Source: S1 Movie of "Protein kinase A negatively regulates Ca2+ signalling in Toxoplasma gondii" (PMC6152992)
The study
The authors place the kinase subunit PKAc1 under a promoter that is shut down by anhydrotetracycline (ATc), and test what the kinase does when Toxoplasma tachyzoites (the motile, fast-dividing form) meet host cells.

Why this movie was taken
It is a control. The parasites are the parental strain (Δku80/TATi), with normal PKAc1, not treated with ATc. They were spun onto human foreskin fibroblasts (HFFs) and filmed live. It is a single greyscale panel that looks like transmitted light; no fluorescent marker is mentioned for this movie. According to the caption, a slender arrow marks a tachyzoite that had entered a host cell before filming began, and another white arrow marks a tachyzoite to follow. The printed clock runs from -20 to 206 s over 114 frames, about 2 s apart; what time zero marks is not stated, but is probably linked to entry. No scale bar is visible in the frames shown.

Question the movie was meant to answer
How do control tachyzoites and the host cells behave around the time of parasite entry, and does either change afterwards?

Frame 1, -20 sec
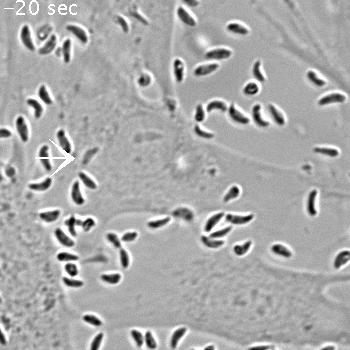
Toxoplasma tachyzoites are settled on a fibroblast layer, and most still appear to be outside the host cells. These obligate intracellular parasites must enter a cell to replicate. From other work, calcium and cyclic-nucleotide signalling trigger secretion of micronemal adhesins, and an actin-myosin motor beneath the parasite membrane drives gliding. The apical end then forms a tight junction with the host membrane, and the parasite pulls itself through in tens of seconds, enclosed in a vacuole made largely of host membrane. Afterwards motility has to stop while the host cell stays intact. The study asks whether PKAc1 matters around this transition; here the kinase is normal, so this movie sets the baseline.

Most tachyzoites are dark, halo-edged crescents, as expected for compact cells surrounded by medium, and they lie singly or in small groups over and between the fibroblasts. Just beyond the arrow tip, one crescent is paler and almost without a halo, which fits a parasite already surrounded by host cytoplasm, probably the one that entered before filming, though a focus difference could also lower its contrast. A few other pale bodies may likewise be internal. The fibroblasts are flat and spread, with granular cytoplasm and faint, continuous borders, so they show no obvious damage. A single frame cannot show which parasites are moving.

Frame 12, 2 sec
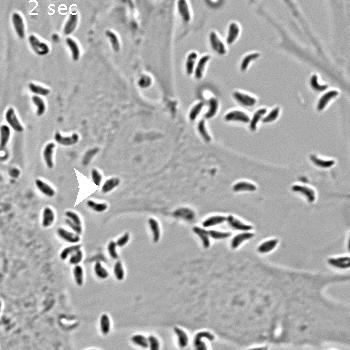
The extracellular tachyzoites are actively motile, while those that appear to be inside host cells stay still. Across the field the dark, haloed crescents pivot, flip and slide, mostly within about a body length. Some briefly appear as round spots, as if standing on one end. Neighbours turn in different directions, so this is not simply drift. It is probably the actin-myosin motor pulling on secreted adhesins, with frequent reorientation as parasites probe the host surface.

Over the same 22 s, the pale tachyzoite marked before filming keeps its position and angle, which strengthens the case that it is internal and makes a mere focus difference less likely. One of the other pale shapes lies within a faint oval in a fibroblast and is probably a nucleolus rather than a parasite.

The arrowhead now picks out one of a restless pair. It has swung away from its partner and looks slightly paler than its neighbours, perhaps because entry is beginning, but it is still largely dark and no constriction is clear. The fibroblasts remain flat and intact.

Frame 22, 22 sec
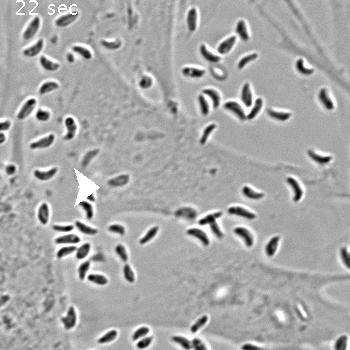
The arrowed tachyzoite enters its host cell within about 8 s and then stops moving. From 2 to about 8 s it advances nearly half a body length away from its former neighbour and loses its dark contrast from front to back. At 4-6 s its leading part is already pale while its rear is still dark, with a slight narrowing between them, and by about 10 s the whole body is nearly as pale as the parasite marked before filming. From 12 to 22 s it keeps its place and angle. This sweep fits motor-driven passage through the moving junction, which probably lies where pale meets dark, although neither junction nor vacuole is labelled. Time zero therefore lies just before the push. The passage is quick against the roughly 30 s average measured for normal tachyzoites in other work (PMC5101828).

Extracellular tachyzoites keep flipping and pivoting, and one near the middle stands briefly on end before lying down again. The stop is therefore specific to the internal parasites. In this strain normal PKAc1 may help switch motility off, though this control alone cannot test that. The host fibroblast stays flat, with no visible retraction or collapse.

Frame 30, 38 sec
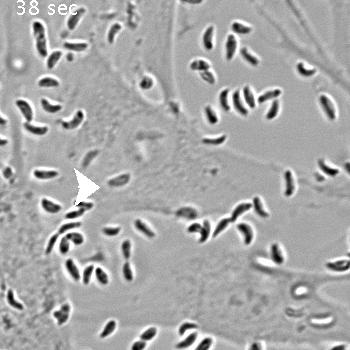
The internalised tachyzoites remain still while those outside keep moving. The arrowed parasite, now 38 s into the clock, has kept its place and angle since the last note, as has the one marked before filming. A third pale body at the fibroblast margin is equally fixed, so it is probably internal too. Switching off motility therefore lasts beyond the entry push, although confinement in the vacuole and host cytoplasm could also restrain movement.

Outside, neighbouring parasites swing through different angles: one at a fibroblast edge turns from upright to nearly horizontal, mostly in the last few seconds. A fairly pale tachyzoite near the upper fibroblasts also pivots and darkens, so low contrast alone does not prove entry; paleness with stillness is better evidence. Bright bodies that drift across the lower fibroblast are probably parasites suspended above focus, so currents may contribute to some extracellular motion. The host cells keep their borders and spread shape.

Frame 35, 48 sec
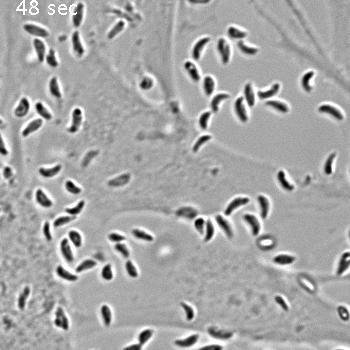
The system keeps its split: internalised tachyzoites have stayed quiet, while extracellular ones keep working their motors. The followed parasite, the one marked before filming and the third pale body hold place and angle for another 10 s, so there is no sign of renewed motility or exit.

Beside the followed parasite, an extracellular tachyzoite lifts onto one end, stays upright for about 4 s, then lies down again at a new angle. Such upright phases resemble the twirling known from other work, probably powered by the actin-myosin motor with one pole attached.

One tachyzoite travels steadily for about one and a half body lengths along the lower fibroblast border, which looks like gliding, and pales by the end. It may be starting to enter, but it has not stopped. The bright bodies shift in different directions, and one sharpens into a dark crescent, probably settling onto the layer, so one shared current is less likely. The host cells remain spread.

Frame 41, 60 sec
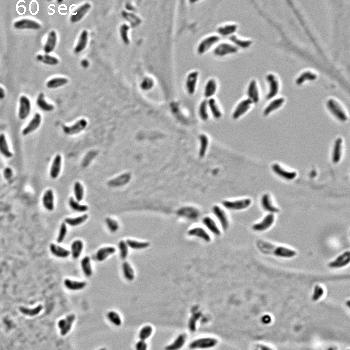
A second tachyzoite is probably entering. The one that paled along the lower fibroblast border turns inward and stays pale: by about 50-52 s its contrast matches that of the followed parasite, and by 58 s it has advanced about a body length in from the border, where it crosses a dark extracellular crescent. Unlike the followed parasite it has not yet stopped, so it may still be pulling itself in. It could instead be sliding beneath the fibroblast, since no constriction is resolved.

The three earlier internal parasites stay fixed for another 12 s, while free ones keep twisting and pivoting. One over the lower fibroblast turns from lying flat to end-on within the last 2 s, and another leaves its neighbours at a fibroblast edge, swinging as it goes. These uneven, individual movements fit motors working against changing adhesive contacts.

Two bright suspended tachyzoites come down to the layer. One becomes a dark crescent, while the other passes into a faint outline touching a neighbour, probably a focus effect rather than entry. The fibroblasts keep their borders and spread shape, with no visible damage or parasite exit.

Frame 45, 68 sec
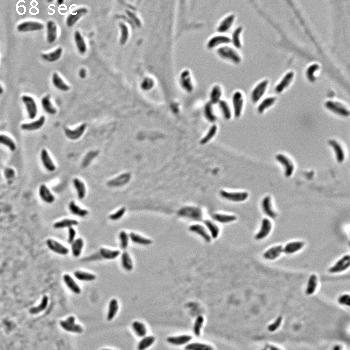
A second tachyzoite has probably completed entry. The pale parasite that moved in from the lower fibroblast border swings more upright, then comes to rest about a body length inside that cell by about 66 s. It keeps its low contrast even as the dark crescent it crossed goes on turning beside it. Its movement outlasted its paling by well over 10 s, so loss of the halo and arrest need not coincide, although sliding beneath the cell is still possible. The followed parasite, the one marked before filming and the third pale body stay put, with no sign of exit.

The free parasite that stood end-on over the lower fibroblast lies flat again within about 4 s. Another leaves a tight group near the third pale body and swings nearly horizontal in about 4 s. These separate turns again fit actin-myosin force acting through changing adhesive contacts. One tachyzoite near the upper fibroblasts curls into a tight C within 2 s and holds it, probably by bending its body, although a change in tilt could exaggerate the curve.

The faint outline touching a neighbour regains dark, textured contrast by 68 s, strengthening the view that it was out of focus rather than entering. The fibroblasts remain spread with intact borders.

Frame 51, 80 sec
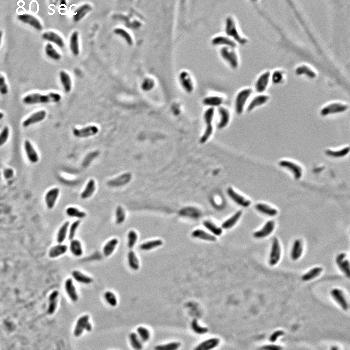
The system stays divided: extracellular tachyzoites keep flexing and pivoting, while the followed parasite, the one marked before filming and the third pale body hold place and angle through 80 s. The pale parasite that settled inside the lower fibroblast also keeps its place and stays pale for the whole interval, even with a dark crescent turning against it. That sustained stillness strengthens the case for a second entry. The followed parasite has now been quiet for over a minute, with no exit.

The tachyzoite curled into a C near the upper fibroblasts opens out within about 10 s, so the bend was reversible, probably active flexing of its cortex. Its neighbour tips end-on and is still upright at 80 s. Another pivots off a tapering pale process, probably a fibroblast extension, which stays behind, so the contact was adhesive and temporary.

One small tachyzoite beside the followed parasite loses much of its dark contrast and halo in the last 4 s. It could be starting to enter, but it is still turning, and contrast alone can mislead, so this needs sustained stillness to confirm. The fibroblasts remain spread and intact.

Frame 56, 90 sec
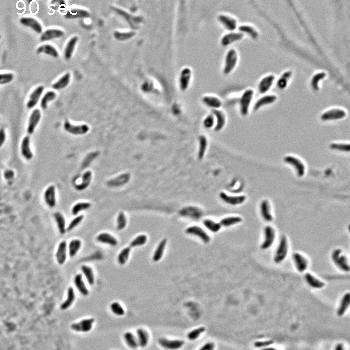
The tachyzoites stay divided by location: the followed parasite, the one marked before filming and the third pale body keep their place and angle through 90 s, with no sign of exit, while free neighbours go on turning and bending. The fibroblasts remain spread with unbroken borders.

The small tachyzoite that paled beside the followed parasite has not settled. It swings well away from upright by 86 s, darkening as it does, then turns back and pales again by 90 s. Entry is therefore unlikely, and tilt or focus probably explains its contrast.

Nearby, two tachyzoites touching end to end turn together, mostly after 86 s, without separating. They probably adhere at their poles, perhaps through surface adhesins, so motor force from either could swing both. Near the upper fibroblasts, another tachyzoite straightens by 86 s and hooks sharply by 88 s, again suggesting active bending of its flexible cortex, though tilt could add to the curve.

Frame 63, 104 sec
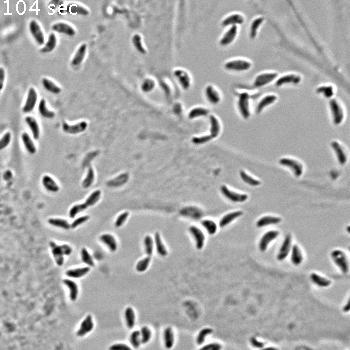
The internal tachyzoites hold place and angle through 104 s, including the second parasite that settled over the lower fibroblast, so quiescence now outlasts the followed parasite's entry by well over a minute, with no exit. Free tachyzoites remain active and are still arriving. Just beside the followed parasite, a bright suspended one comes down, stands end-on at 100-102 s, then lies flat. The parasite already there slides roughly a body length away and meets a neighbour end to end. Gliding probably carries it, although the newcomer may have nudged it. Another suspended parasite near the middle fibroblasts also settles and darkens.

The end-to-end pair stays joined for the whole interval, even as one member tips nearly end-on at about 100 s, so their polar contact withstands turning.

The tapering process shortens to a faint spot between 92 and 94 s, just as a crescent's tip reaches it. It was similarly short before it lengthened beside an attached parasite at about 62 s, so it is probably a flexible fibroblast process that extends and recoils, rather than one that has torn away, though tilt could also change its length. The main fibroblast bodies stay spread and intact.

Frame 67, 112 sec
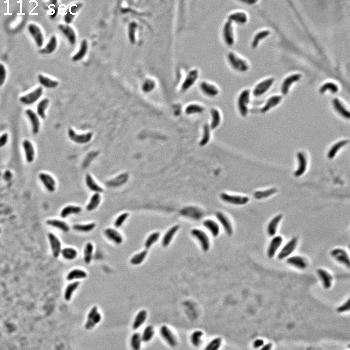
Free tachyzoites keep testing surfaces and neighbours, and one over the middle fibroblast may be starting to enter. This small crescent swings towards horizontal and slides past its larger neighbour from 104 to 110 s. By 112 s it abruptly loses most of its dark contrast, with a rounded end and a slight narrowing beside it. A waist like this would fit squeezing through the moving junction, but tilt could mimic it. Some earlier pale parasites did not enter, so it must stay pale and then become still.

The contact formed by the parasite that slid away from beside the followed one was short-lived: it parts from that partner by 112 s, after its other end has met the newly settled parasite. Polar contacts therefore form and break within seconds, as expected of reversible adhesion under motor force.

The followed parasite, the one marked before filming, the third pale body and the second parasite, settled over the lower fibroblast, hold still through 112 s, without exit. The host fibroblasts remain spread.

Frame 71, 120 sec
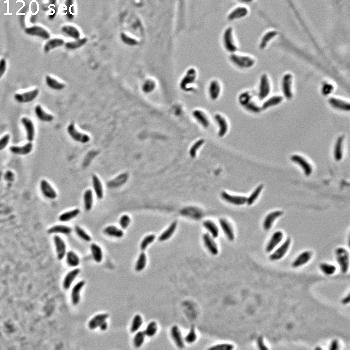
The small tachyzoite over the middle fibroblast was not entering: it turns dark and haloed again within about 4 s, swings steeply and by 120 s touches its larger neighbour end to end. The apparent waist was therefore probably a product of tilt, and paleness without stillness has again failed to predict entry.

The free parasites keep moving in this attach-and-release way. Several tip onto one end for 2-4 s, probably held by one pole while the actin-myosin motor turns the body. The two beside the followed parasite, joined tip to tip until about 116 s, lie side by side by 120 s, whereas the longer-lasting end-to-end pair stays joined as its lower member swings towards upright. Polar adhesions thus differ widely in lifetime, perhaps with contact area or adhesin turnover.

The followed parasite, the one marked before filming and the third pale body remain fixed, now almost two minutes into the clock, without exit. Their hosts stay spread and unbroken, so neither parasite nor host shows a delayed response to entry so far.

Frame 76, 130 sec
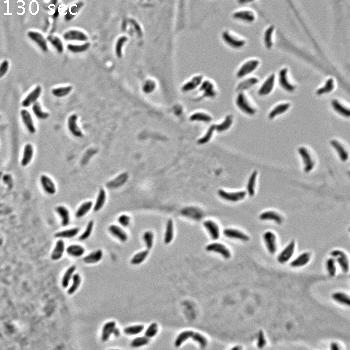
The followed parasite stays anchored even when a motile neighbour reaches it. The two extracellular tachyzoites beside it, side by side at 120 s, pivot back into a tip-to-tip line, and by 126 s the nearer one points at or touches the internal parasite's end. It then swings steeply away by 130 s. The followed parasite does not shift or turn, as expected if host membrane and cytoplasm separate it from those outside, although simple overlap without real contact is possible. The parasite marked before filming and the third pale body also hold still.

Outside, polar contacts keep forming and loosening. In the middle group, a small tachyzoite turns over several seconds and meets a neighbour's tip by 130 s, while a pair to one side of them opens a narrow gap at 124-126 s, then closes it. A pale crescent among the upper free parasites still shifts, so entry is not supported. The fibroblasts remain spread and intact.

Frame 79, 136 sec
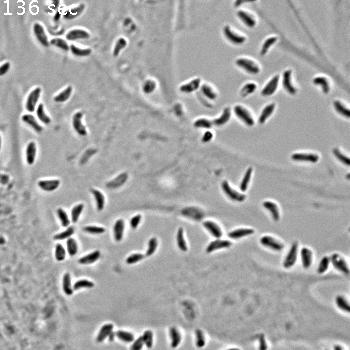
The internalised tachyzoites remain quiet through 136 s: the followed parasite, the one marked before filming and the third pale body hold place and angle. The two free parasites that had lined up toward the followed one part and swing to different angles, so that contact, or overlap, led neither to entry nor to any response from the internal parasite.

Outside, contacts form and release within seconds. In the middle group, one tachyzoite tips end-on by 132 s and is still upright at 136 s, while its two neighbours come to lie tip to tip. Along the lowest fibroblast edge, an arched pair separates by 132 s and its members end up apart. An isolated crescent swings to nearly horizontal, mostly in the first 2 s, then looks straighter, probably through cortical flexing, though rolling could hide its curve.

The pale crescent among the upper parasites turns and becomes dark and haloed by 136 s, further weakening the case for entry. The fibroblasts remain spread and intact.

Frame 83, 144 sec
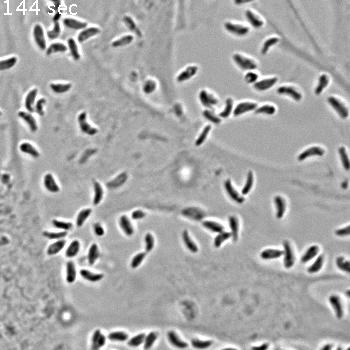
The internalised tachyzoites stay quiet through 144 s, and the free ones keep pivoting without entering. The followed parasite, the one marked before filming and the third pale body do not shift, even with motile neighbours close by.

Next to the third pale body, one tachyzoite swings steadily through roughly a right angle in 8 s, its inner end staying near two neighbours, as if tethered there by adhesins while the motor turns its body. In the middle group, the upright tachyzoite lies down within 2 s, whereas one at the left fibroblast edge tips end-on by 142-144 s. The isolated straight crescent regains its arch by 140 s, so its straightening was reversible, through flexing or rolling.

Two bright suspended parasites drift the same way by a little under a body length, so a weak current is more plausible than I suggested earlier. Settled parasites turn in opposite senses, which still favours their own motors. The fibroblasts remain spread and intact.

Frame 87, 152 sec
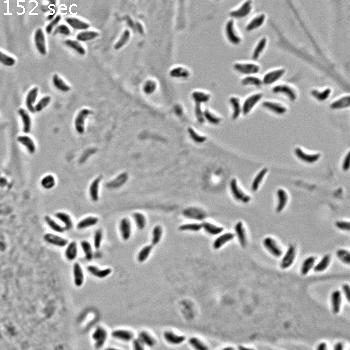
The internal tachyzoites stay quiet through 152 s: the followed parasite, the one marked before filming and the third pale body keep place and angle, while free parasites keep rolling, tipping and pivoting.

The isolated crescent straightens by 146 s, then curves the opposite way by 148 s. This reversal favours a fairly rigid, curved body rolling about its long axis, as in the helical motion known from other work, so rolling probably explains its earlier straightening better than flexing.

Beside the third pale body, one crescent swings progressively until it lies horizontal and meets a neighbour's tip at 152 s, while a small tachyzoite near the end-to-end pair turns the opposite way. That pair stays joined. Another, near the left fibroblast edge, stands end-on from 148 s.

Two suspended parasites again drift the same way, strengthening the case for a weak current, but opposite turns by settled neighbours still point to their own motors. The fibroblasts remain spread and intact.

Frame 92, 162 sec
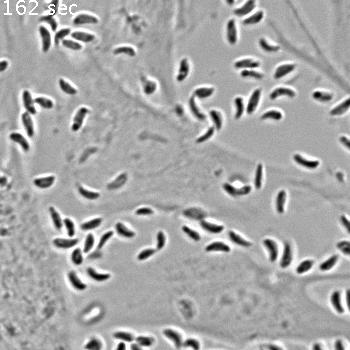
The system keeps its split through 162 s: the followed parasite, the one marked before filming and the third pale body hold place and angle, while free tachyzoites turn around them. The followed one's closest neighbour sweeps from upright to nearly horizontal, mostly between 154 and 162 s, yet the internal parasite is neither pushed nor turned. That again fits host cytoplasm isolating it, with its own motility off.

Outside, a bright suspended tachyzoite reaches a settled crescent at about 154 s. It then shifts around it for 8 s without lying flat, perhaps loosely caught by adhesion, though it could simply be drifting above. The isolated crescent swings steeply by 156-158 s and returns by 162 s, so its motor turns it without committing it to entry. In the middle group two parasites meet tip to tip by 160 s, while beside the third pale body another pair has parted. The fibroblasts remain spread and unbroken, with no visible delayed response to entry.

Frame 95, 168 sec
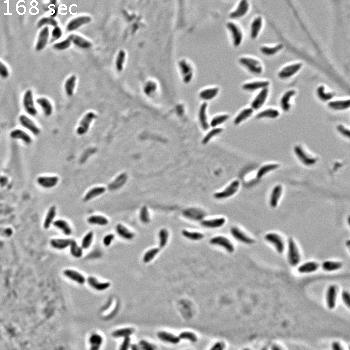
The internal tachyzoites stay quiet through 168 s, again despite direct approach from outside. The followed parasite's closest neighbour swings through horizontal until its tip reaches the followed one's end, yet the internal parasite keeps place and angle. The one marked before filming and the third pale body are equally fixed.

Outside, the bright suspended tachyzoite leaves its crescent by 166 s and by 168 s lies between it and a slender parasite that has been tilting away from upright since 162 s. Another suspended parasite shifts the same way by a similar distance, so a weak current probably carried both, and my earlier suggestion of adhesive capture now looks weaker. The crescent turns and moves the opposite way, as expected of its own motor.

Near the third pale body, a small tachyzoite turns from horizontal to upright and pales, which alone is poor evidence of entry. The long-lasting end-to-end pair stays joined, and the fibroblasts remain spread and intact.

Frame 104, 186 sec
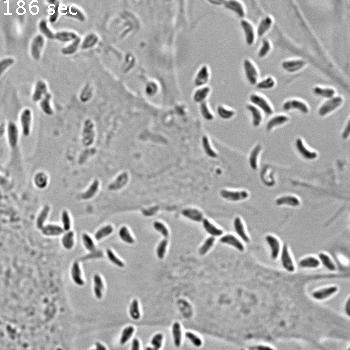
The internal tachyzoites keep their quiet through 186 s: the followed parasite, the one marked before filming and the third pale body hold place and angle, while the followed one's closest neighbour steepens and pulls away from its end. That contact again led to no visible response.

From about 176 s parasites across the field pale together and show more internal texture, which points to a focus shift rather than collective entry. One beside the parasite marked before filming turns upright by 180 s, tilts again at 182 s and is upright once more by 186 s. It is pale, but so are its neighbours, and because it still swings, new entry is not supported.

Free parasites remain active. The bright suspended one tips end-on by 180 s, while the slender crescent beside it swings upright; another suspended one settles as a dark crescent by 186 s. A tip-to-tip pair over the lower fibroblast has parted, whereas the long-lasting pair stays joined. The fibroblasts remain spread, with no visible collapse.

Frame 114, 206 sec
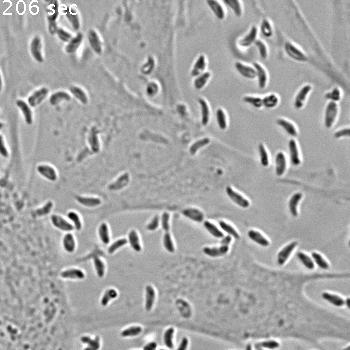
Tachyzoite behaviour still depends on whether the parasite is inside or outside a host cell as the movie ends. The followed parasite, the one marked before filming and the third pale body hold their places over this interval, and so does the second parasite that settled over the lower fibroblast. The followed one's closest neighbour swings to nearly horizontal by about 196 s. The pale parasite beside the premarked one looks C-shaped at 192-202 s, then tilts the other way and darkens as its end overlaps the premarked one, so it has not entered.

The bright suspended tachyzoite flattens and gains texture by about 196 s, then turns upright as a dark settled crescent between two others. Another crescent turns upright by 190-192 s with a faint thread trailing from one end, still visible until about 200 s, perhaps an adhesive tether or a membrane trail.

Quiescence thus lasts about three minutes after the followed entry and over two minutes after the probable second one, with no exit and no visible fibroblast collapse. Since its entry the followed parasite has turned only by roughly 15 degrees. Normal PKAc1 may help maintain that quiet, but only comparison with ATc-treated, PKAc1-depleted parasites can test this.

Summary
Toxoplasma tachyzoites move while searching for a host and stop once inside. From other work, an actin-myosin motor pulling on secreted adhesins drives gliding and entry. From -20 to 206 s, extracellular tachyzoites pivot, roll, tip on end and briefly stick together, mostly within a body length, while new ones settle. A weak current adds slight drift.

The followed tachyzoite advances nearly half a body length at 2-8 s, paling from front to back, and then stays quiet to 206 s, turning only about 15 degrees. The parasite that entered before filming stays quiet too. A second tachyzoite loses its halo along the lower fibroblast border at about 40-50 s, moves a body length inward and rests from about 66 s, so it probably entered as well. The third pale body creeps about two-fifths of a body length, in step with nearby host features, so its host probably carries it. Several other parasites pale, then darken and move again, so only paleness with stillness suggests entry. The fibroblasts remain spread. In other work, disrupting PKAc1 stimulates premature egress (PMC9624417), which fits a role in keeping internal parasites quiet, but this control cannot test that.

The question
Partly. Control tachyzoites move before entry and become quiet afterwards: compare -20 and 2 s with 12-22 s for the followed one, and 48-60 s with 68 s for the second. There is no renewed motility or exit for about three minutes, even when free neighbours touch or overlap the followed parasite. The fibroblasts show no collapse, rounding or loss of borders. In another movie of this study, with PKAc1 depleted, the host visibly contracts by about 30-40 s, so a change of that size would have shown here. However, only one entry is clear and one probable, the junction and vacuole are unlabelled, and transmitted light would miss calcium changes or small membrane leaks. A role for PKAc1 needs the ATc-treated comparison.

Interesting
1. The second pale parasite kept moving for well over 10 s after losing its halo. Once at rest it drifted nearly half a body length by 206 s, the same distance and direction as the lower fibroblast's nucleus, so the host probably carries it. Slower entry is likely, but it could have slid beneath the cell. Confidence is moderate. Staining external parasites before permeabilization, with z-stacks, would test it.

2. Polar contacts between free tachyzoites last from seconds to the whole movie: one end-to-end pair stays joined from -20 to 206 s. Adhesins at one pole could explain the brief contacts, while the lasting pair may be sisters not yet separated after division. Confidence is moderate for the durations, low for mechanism. Apical and basal markers, with adhesin mutants or cytochalasin D, would test it.

3. The tapering process is extended at -20 s, short at about 12-50 s, long at 62-92 s, a spot at 94 s and extended again at 180-206 s. A flexible host process tugged by parasites, or one changing tilt, fits better than a single retraction. Confidence is low to moderate. Host membrane labelling with z-stacks, with and without motility inhibitors, would test it.

